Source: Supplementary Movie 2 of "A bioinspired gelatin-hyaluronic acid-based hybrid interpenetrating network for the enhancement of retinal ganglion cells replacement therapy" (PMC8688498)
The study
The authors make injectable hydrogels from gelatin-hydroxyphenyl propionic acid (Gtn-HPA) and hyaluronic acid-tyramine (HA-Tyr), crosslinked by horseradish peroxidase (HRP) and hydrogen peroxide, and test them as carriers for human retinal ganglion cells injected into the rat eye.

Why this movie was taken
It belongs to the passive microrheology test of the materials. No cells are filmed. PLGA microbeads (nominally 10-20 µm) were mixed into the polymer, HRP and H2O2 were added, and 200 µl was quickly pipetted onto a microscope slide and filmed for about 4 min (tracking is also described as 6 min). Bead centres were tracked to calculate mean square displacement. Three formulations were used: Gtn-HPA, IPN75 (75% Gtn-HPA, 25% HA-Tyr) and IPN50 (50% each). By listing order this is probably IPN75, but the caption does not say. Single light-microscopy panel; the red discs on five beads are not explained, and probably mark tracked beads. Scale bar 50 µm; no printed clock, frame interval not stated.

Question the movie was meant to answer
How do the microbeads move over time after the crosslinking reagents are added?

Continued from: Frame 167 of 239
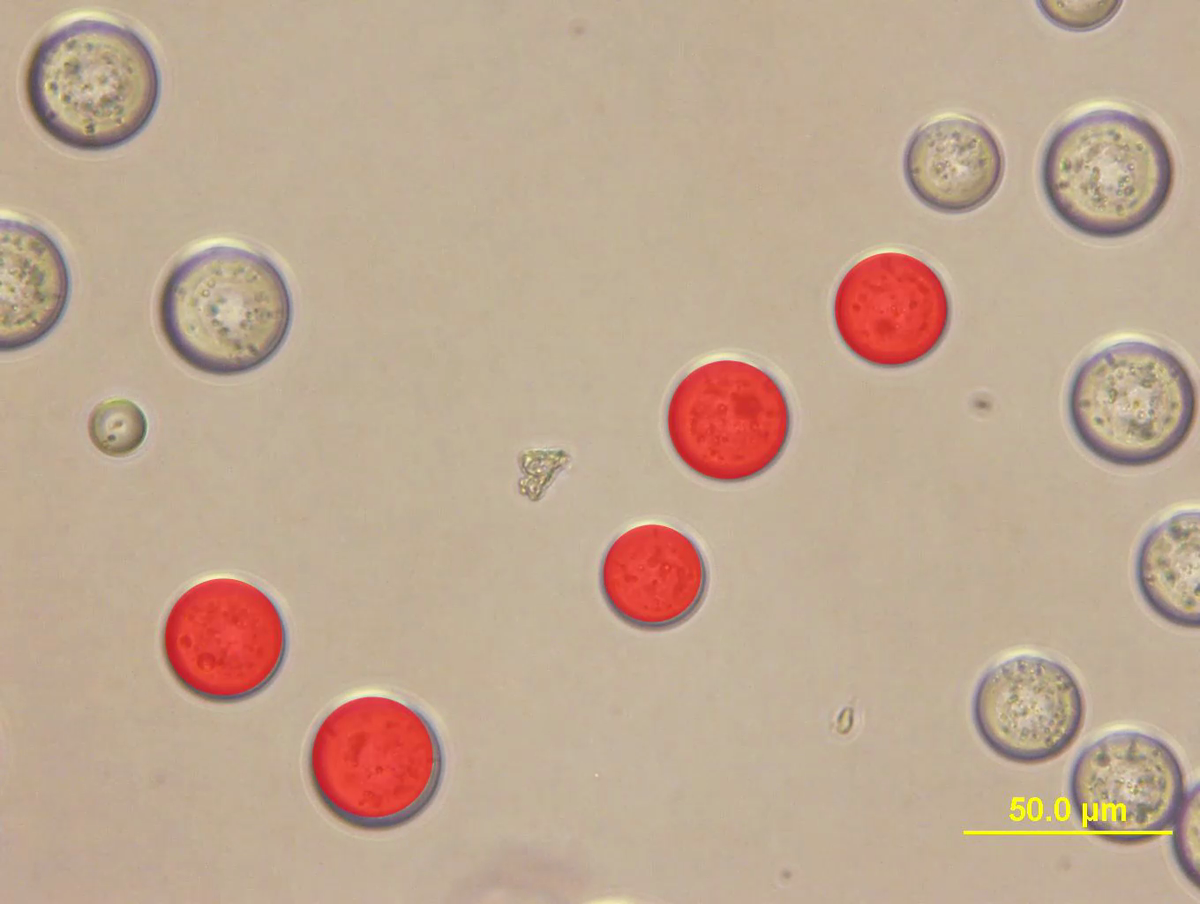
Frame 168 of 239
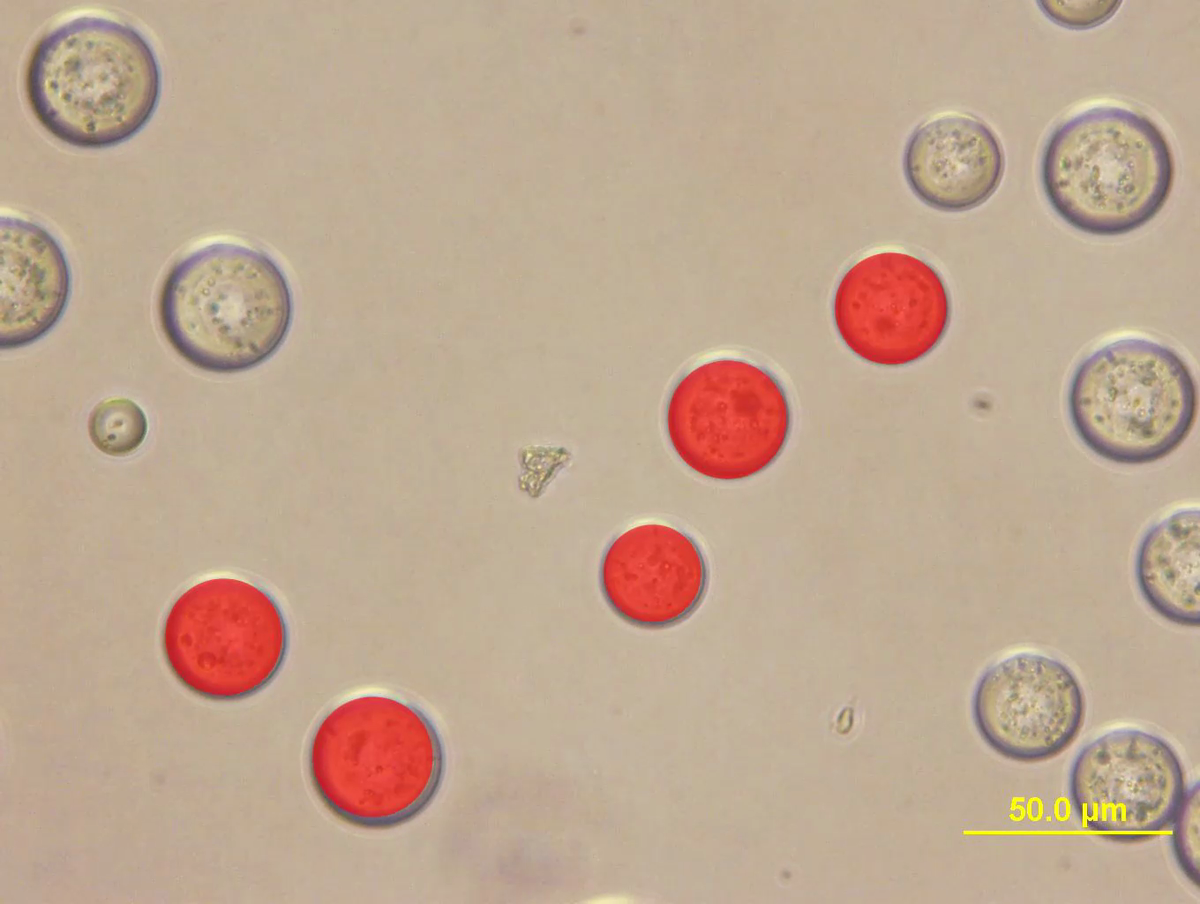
The drop is suddenly displaced backwards over the glass, probably by a brief disturbance. In a single frame, about 1 s if the movie lasts 4 min, the out-of-focus shadow jumps back by roughly 15 µm toward the marked pair and becomes broader and fainter, as if blurred by fast motion. The large beads shift the same way by about 0.3-0.8 µm and the 14 µm bead by only about 0.2 µm, while the elongated particle and the dot-like speck, probably stuck to the slide, do not move and stay equally sharp. Neither stage movement nor refocusing explains that.

Displacement that is zero at the glass, small for low beads, larger for tall ones and largest for material far above is what a sheared layer would show. A push on the drop, or a sudden change of its surface, could cause it. A change in the angle of the light could imitate it, because high objects would seem to shift most; brightness does not change. Either way, beads on or near the glass can still be moved, so they are not rigidly fixed to the slide. HRP-made bridges may hold them elastically, but one frame cannot show whether they yield or spring back.

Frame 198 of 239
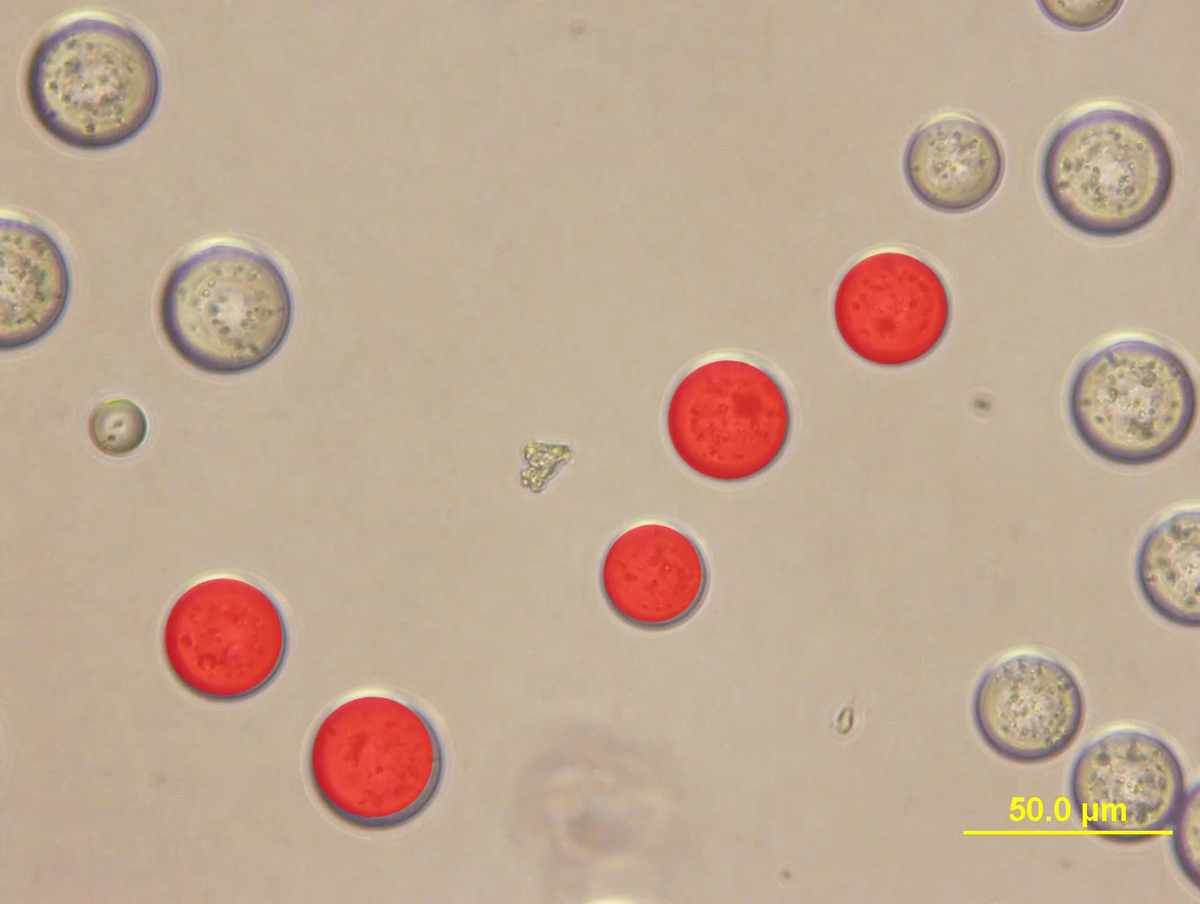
The material around the beads springs back after the sudden displacement, which suggests that they are now held elastically. Over the first two or three frames the shift grows to about 0.3-1 µm; then the bead rims and their pores creep back over some 20-30 frames and recover roughly 70-100% of it. The tiny particles on the slide never moved. A simple viscous liquid would not carry beads back to where they started, so a young network, probably built by HRP, is a good candidate. Elastic tethering to the glass, or a slow return of the lighting, could look similar, since the rims also pale and recover over the same time.

The recovery is not general. The clump does not return to its earlier place but moves about 1 µm further in the direction of the jump, as a loosely attached object might. The out-of-focus ring completes its jump of some 25-30 µm within about three frames, stays on the near side, and then drifts about 10 µm sideways, away from the two lower marked beads, mostly in the earlier part of the interval. Material high in the drop or its surface can therefore still move, although the steady flow seen before has stopped.

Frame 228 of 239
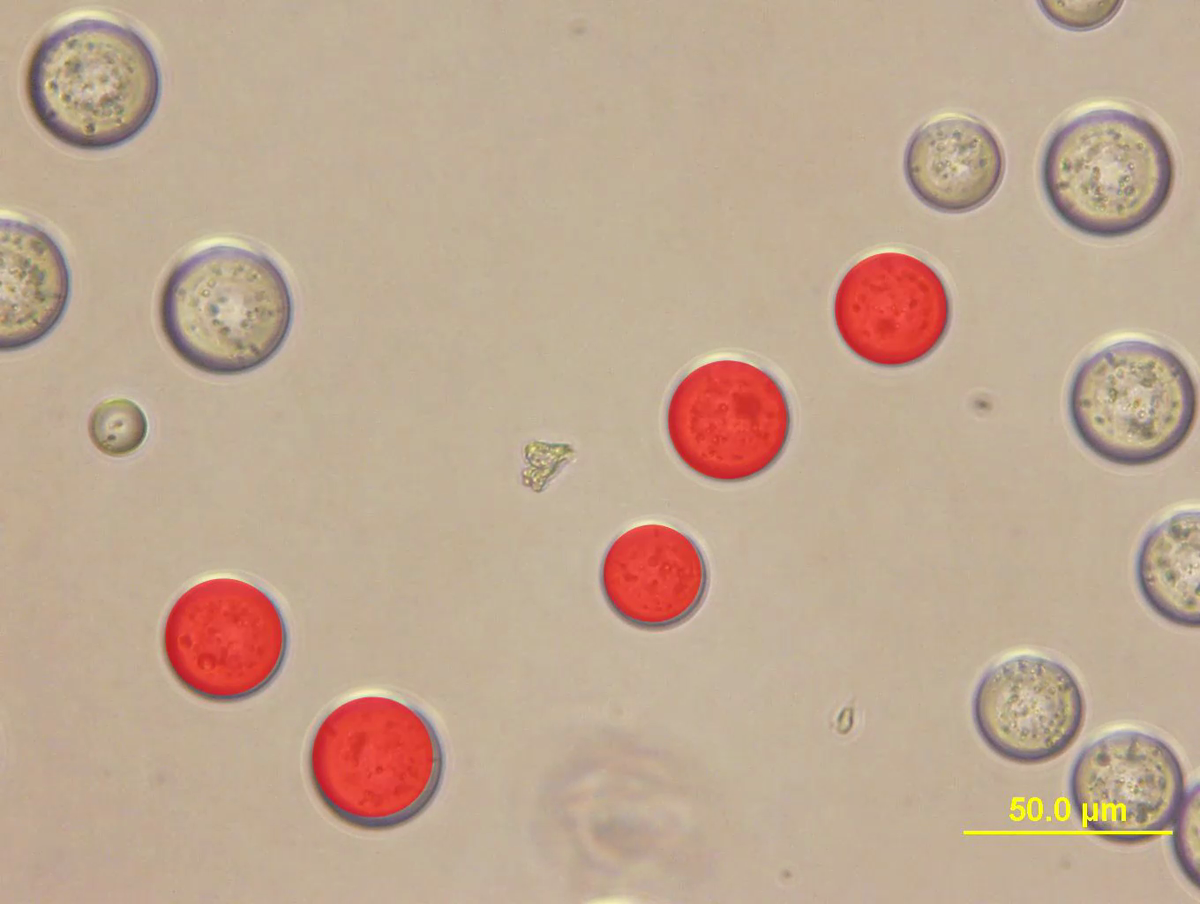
The focal layer is now about as still as this movie shows it, and material at another depth has nearly stopped too. The out-of-focus ring creeps only about 6 µm further away from the two lower marked beads, against about 10 µm of sideways drift in the previous interval. If 30 frames last about 30 s, that is about 0.2 µm per second. The gradual loss of speed looks like fading flow after the disturbance. HRP-built phenol bridges thickening the polymer would slow flow like this, but so would a disturbance dying away by itself.

Bead rims, the 14 µm bead and the elongated particle hold within about 0.3 µm, so the beads have kept the positions to which they recovered. The clump shifts by about half a micrometre, less than the 1 µm before, so it may be more firmly held, but its earlier pauses did not last. Beads that crept by 1-5 µm in the first minute and now stay put fit a gel around them, without dating its formation.

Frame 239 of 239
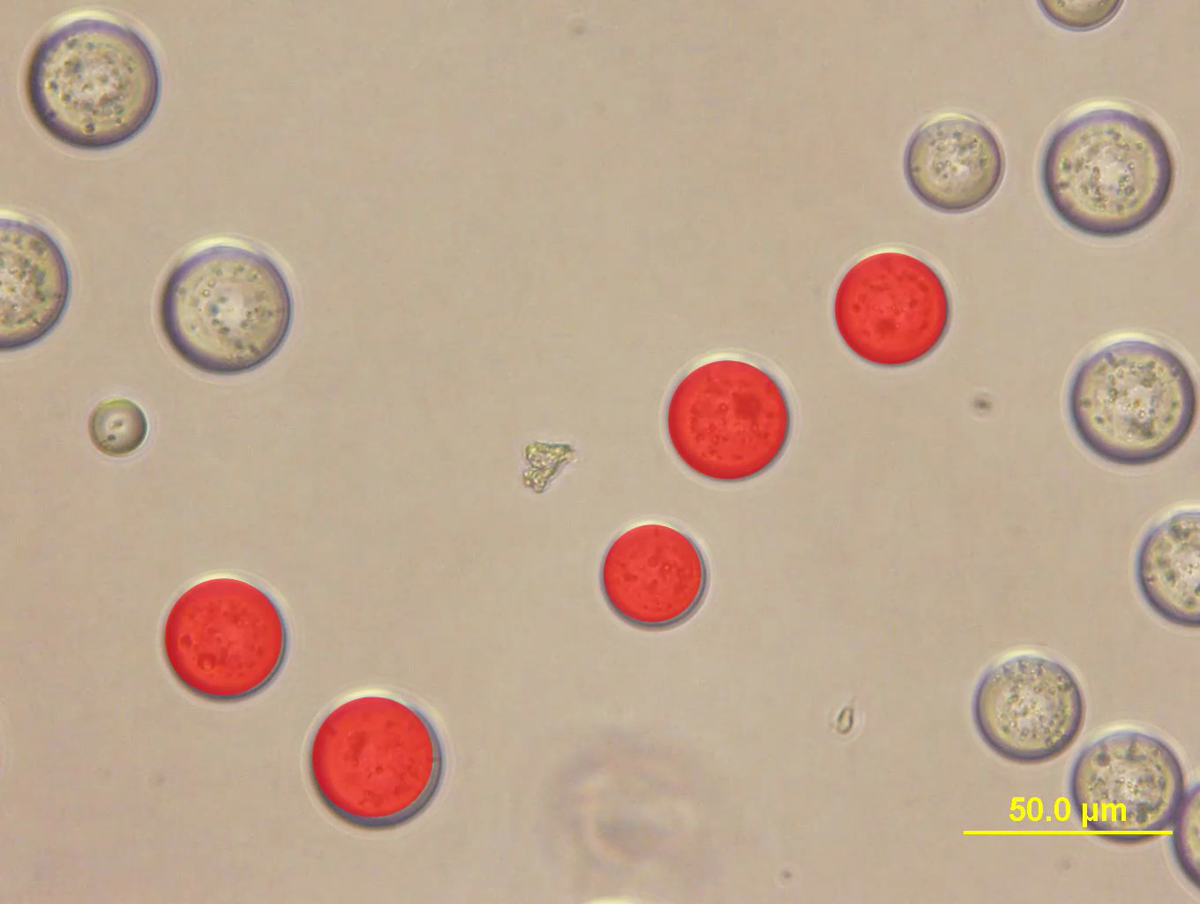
The focal layer ends the movie effectively immobile, with the beads behaving as if held by a gel, very thick polymer or the glass. Over these last 11 frames bead rims, the 14 µm bead and the elongated particle stay within about 0.3 µm, and the clump now holds its place and posture too. It paused like this before, so so short a rest does not prove a firmer grip.

The out-of-focus ring still creeps about 1.2 µm away from the two lower marked beads. If that took about 11 s, its pace is about 0.1 µm per second, the lowest so far, so material high in the drop is close to rest but not demonstrably solid.

HRP-built phenol bridges probably stiffened the polymer. The beads did creep early on, became nearly still within the first one to two minutes, and sprang back after the later disturbance, which together favour a soft gel around them. Stillness alone could also come from resting on the slide. For a related hyaluronan-tyramine and Gtn-HPA mixture at 37 °C, gel points within about 10 s and a stiffness plateau within 3 min are reported (PMC9078457), but its enzyme and peroxide doses may differ from these.

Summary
HRP uses H2O2 to join phenols on gelatin, and on hyaluronic acid if this is a blend. The bridges should turn the polymer solution into a load-bearing network, which the PLGA beads test passively. Assuming 239 frames span 4 min, one frame is about 1 s.

Two kinds of motion run together. In focus, beads creep: by frame 63 the central upper marked bead has shifted about 3-5 µm, its two marked neighbours 2-3 µm, the lower-left pair about 0.5-1 µm and unmarked beads 1-2 µm, mostly in one direction. Above them an out-of-focus object crosses more than 100 µm the same way, slowing from about 1.8 µm per second to 0.4-0.6 by frame 121 and 0.2 by frame 167. Tiny particles fixed to the slide do not move, so this is shear of the drop over glass, not stage drift. Bead creep fades after frame 63 and has nearly ended by frame 121. At frame 168 the drop is suddenly displaced backwards; beads shift 0.3-1 µm and largely recover within about 30 frames, while the clump and the upper material do not.

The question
Mostly answered for this one sample. The beads crept unevenly by roughly 0.5-5 µm in the first minute, then became nearly immobile apart from one brief displacement and recovery. Frames 1, 27 and 63 show the creep; frames 63, 121 and 167 show the arrest; frames 167, 170 and 198 show the jump and the recovery.

Gelation over the first one to two minutes is a likely reading, because creep near the glass and flow above it both faded and the beads later sprang back. For a related mixture at 37 °C, gel points within about 10 s and a stiffness plateau within 3 min are reported (PMC9078457). A drop coming to rest, or settling and sticking to glass, could still explain the early arrest. The directed creep is not Brownian motion, so an early mean square displacement would mix flow with material stiffness. Marker slippage, the unstated frame interval and the single formulation prevent a firm gel time or comparison.

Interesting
1. The beads sprang back after frame 168 by roughly 70-100%, the 14 µm bead having moved least. Elastic recoil of a young network is the most interesting reading; tethering to glass or a change in light angle are alternatives. I am confident of the recovery, moderately of elasticity. A deliberate small push, repeated at set times with and without HRP, would test it.

2. The clump moved about 5 µm by frame 63, turning slightly, then about 1.5 µm more by frame 167, jumped back about 1 µm at frame 168 and crept back further by frame 239 without recovering. The central upper bead's pores moved less than its rim, as if it rolled on the glass. Attachment seems uneven, so injected cells might meet different mechanics. Confidence is moderate; non-stick glass would help.

3. Most beads lie near one focal plane, while material above still moves until the end. In a companion movie of the same test, blurred beads come into focus and stay, so settling before setting is likely here too; retinal ganglion cells could then also distribute unevenly. Confidence is good for settling and low for layered setting. Confocal z-stacks with fluorescent beads and cells in a sealed chamber would test both.

